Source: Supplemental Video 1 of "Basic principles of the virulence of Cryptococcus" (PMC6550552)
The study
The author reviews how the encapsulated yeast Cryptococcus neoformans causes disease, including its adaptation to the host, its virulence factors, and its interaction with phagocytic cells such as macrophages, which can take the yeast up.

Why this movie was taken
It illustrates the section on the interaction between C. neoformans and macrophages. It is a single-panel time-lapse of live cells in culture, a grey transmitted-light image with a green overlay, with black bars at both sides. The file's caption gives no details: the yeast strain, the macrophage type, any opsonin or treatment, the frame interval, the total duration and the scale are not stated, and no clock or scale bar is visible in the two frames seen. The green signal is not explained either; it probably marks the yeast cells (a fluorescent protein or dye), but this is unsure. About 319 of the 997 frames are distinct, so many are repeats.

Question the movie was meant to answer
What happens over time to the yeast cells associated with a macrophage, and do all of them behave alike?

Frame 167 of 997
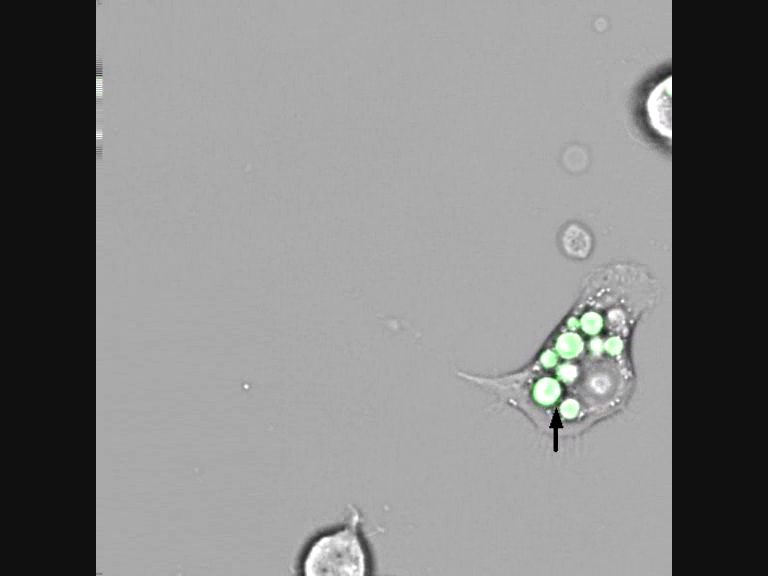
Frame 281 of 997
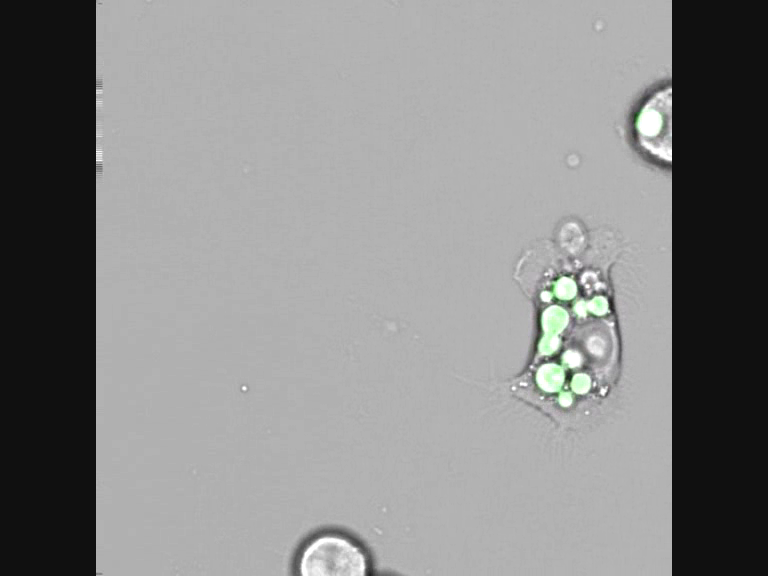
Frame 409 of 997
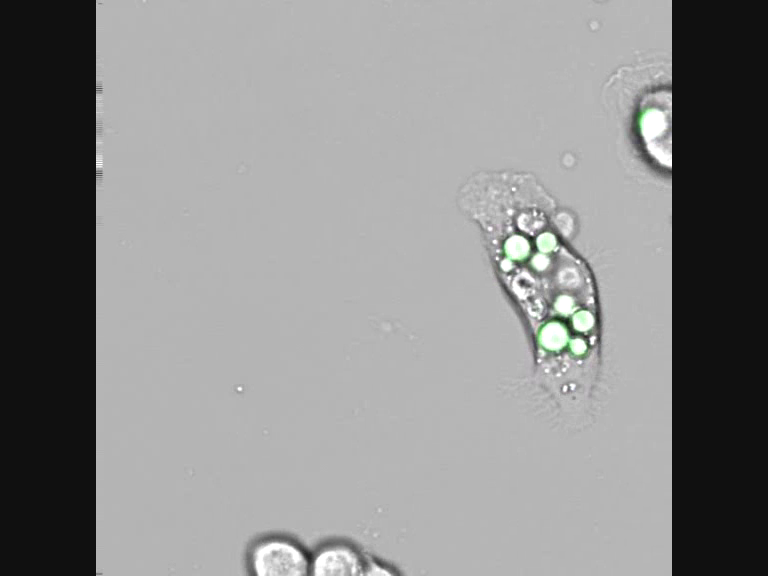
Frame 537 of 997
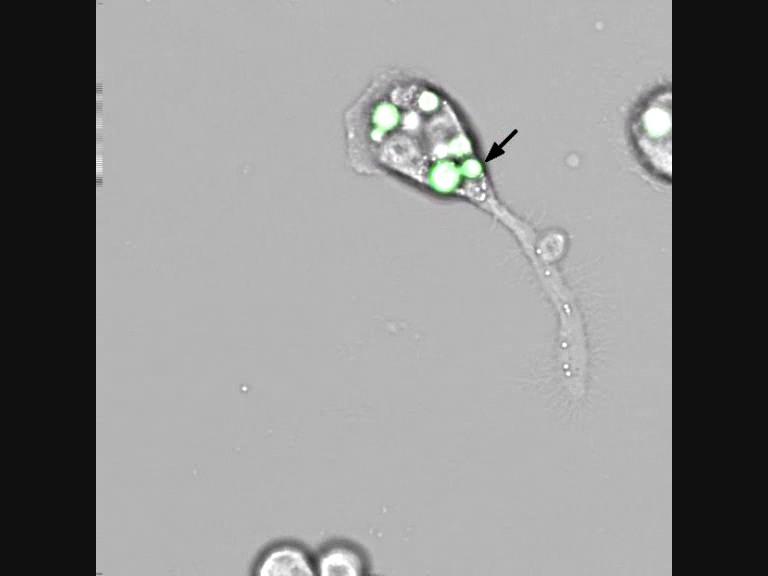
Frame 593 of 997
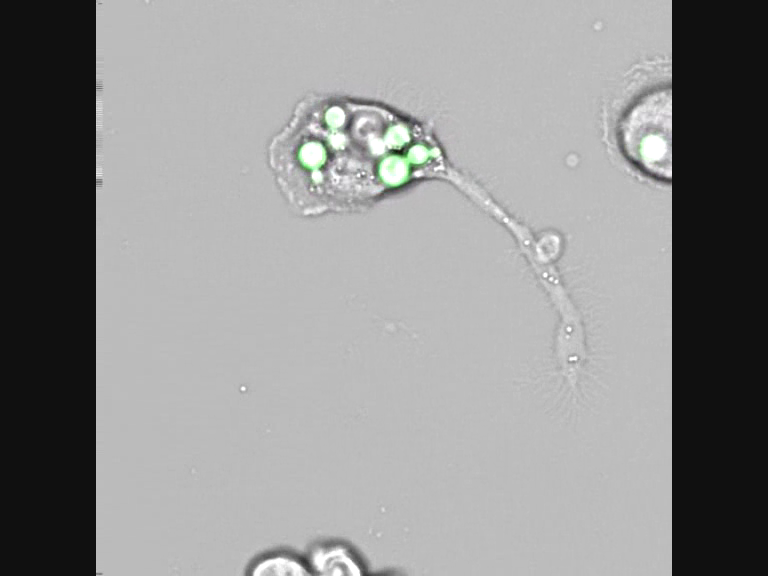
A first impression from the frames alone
Mother and bud break down together, in step, inside a living host. Seen: at 341 both cells carry even signal. At 370 both have dark cores with signal left in patches and rims. At 398 both are unlabelled, refractile, granular remnants that keep roughly their former outlines. Known: macrophages can kill cryptococci, and a bud shares cytoplasm with its mother until septation. Inference: the synchrony suggests either one continuous cytoplasm despite a large bud, or one phagosome that became lethal to both. The dark cores could be swollen vacuoles or condensed contents, so a fungal-driven collapse is as possible as digestion. The joint, abrupt failure limits the mechanisms more than a gradual fade would.

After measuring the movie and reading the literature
Budding yeast pair collapses together inside living macrophage
In one of one such events in this movie, a yeast and its still-attached bud inside a crawling macrophage lost their structure within the same image step and then lost their green label together, while the other yeasts in that macrophage stayed bright; why they failed together is untested.

Untested first: no septum, membrane, acid or death marker exists here, and this is one pair, one event, one movie. Why mother and bud failed together cannot be decided from it.

What is seen is clear. The movie shows GFP-labelled Cryptococcus in a RAW264.7 macrophage, one second of video standing for 30 minutes. With repeated frames removed, the pair is intact at frame 361, and in the next image, 365, both halves are coarse and dark-cored: grey-level variation rises from 18 to 59 in the mother and from 19 to 46 in the bud. Green then decays over about eight images, with half-times of 2.05 and 2.34, a small but consistent bud delay of 0.3 image. Other yeasts in the host stay green: about ten green bodies before, eight after, the loss being this pair. The host crawls on.

The first reader's account needs correction on two points. The even signal before collapse is a saturated channel. The remnants keep their length, but bright area shrinks at once, 1032 to 654 pixels.

The pair's history adds something. The mother carries the authors' first black arrow, for replicating cells, at 43-67, and buds at about 67-75. The same cell is under the white arrow, for killed yeast, at 317-343. Here replication and killing are successive fates of one yeast.

The apparent neck also broadens, from under 2 to about 7 pixels in radius, in green and grey, though unevenly, while one neighbouring mother and bud stays below 2.5. I checked this further and it is not specific: other touching yeasts reach 5.3-6.5 pixels without collapsing, one for frames 767-909 before separating. Those lie at contact distance, so overlap explains them; the dying pair's centres are slightly farther apart than that. Overlap may still add to its neck.

I infer that the halves were one connected cell struck by a single failure, about 50%. A shared lethal phagosome, host squeezing at the narrowing edge, or a fungal failure are not excluded. Bleaching one half, a septum label and a death dye would decide.

The source reports the killing: its text and legend cite this video for yeast attacked and eliminated beside replicating ones. It has no openable figure of the experiment. The passages found do not mention the attached bud, the synchrony or the shared identity of the arrowed cells. GFP loss in dead cryptococci is known (PMC9603711), and mothers and daughters differ in resistance to macrophages (PMC11050866). Nine short searches gave no in-step mother-bud collapse in a macrophage. It is a well-timed example of known killing.

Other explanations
1. Closed mother and bud in one phagosome lethal to both. For: a pale ring around the lower remnant, side by side, slight bud lag. Against: needs two failures within one image step; no phagosome marker. About 30%.
2. Host squeezing deforms and helps rupture the pair, which lies on the narrowing concave edge. Untested; can combine with others. About 20% as main cause.
3. Fungal-driven death (vacuole rupture, failed division) without host attack. For: dark cores. Nothing direct. About 25% as initiating cause; overlaps with the best explanation.
4. Focus loss or bleaching. Against: neighbours sharp and green, remnants tracked in place. Under 3%.
5. Neck widening is overlap or green bloom. For: surviving touching bodies reach 6.5 px and later separate; a bright body lies beside the bud at 195-205. Against: grey channel shows the neck, centres lie farther apart than the radii sum. About 35%. This rival affects the neck, not the collapse. Causes overlap, so figures do not add to 100.

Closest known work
Nearest: PMC6550552 (source; passages and legend read). Same event, reported as killing; what is left as new is the one-image synchrony of mother and bud, the slower label loss, and that the arrowed replicating and killed cell are the same.
PMC9603711 (opened, passages): dead C. neoformans lose GFP; supports loss of green as a death sign, no live pair.
PMC11050866 (opened, passages): old mothers resist macrophage killing better than daughters, odd joined shapes; population assays and 2 h movies, no paired death.
PMC2670303 (opened, passages): budding every 2-3 h, extrusion and transfer in monocytes; no collapse in passages read.
PMC9302974, PMC4757829, PMC3013146, PMC5964189 (opened, passages): phagosome pH and exit, zebrafish control, GFP strains, C. glabrata division; no in-step mother-bud collapse in passages read.
PMC9538179: opened, no match for the words sought.

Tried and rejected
Focus, bleaching, display change: rejected by stable neighbours. Repeated frames hiding a lag: removed. Lag above one image: not found; 0.3-image bud delay found. Neck width as a specific precursor: not upheld, surviving pairs also reach 5.3-6.5 px. Colour lag from video compression: green and grey centres of a moving yeast differ by up to 2.6 px with no consistent lag; this does not fully exclude smoothing over time, so the slow label decay is less secure than the one-step structural change. Whole-lobe green before 361: unusable, clipped. Second collapse in the main host: none seen in sampled frames to 995, not exhaustively tracked.

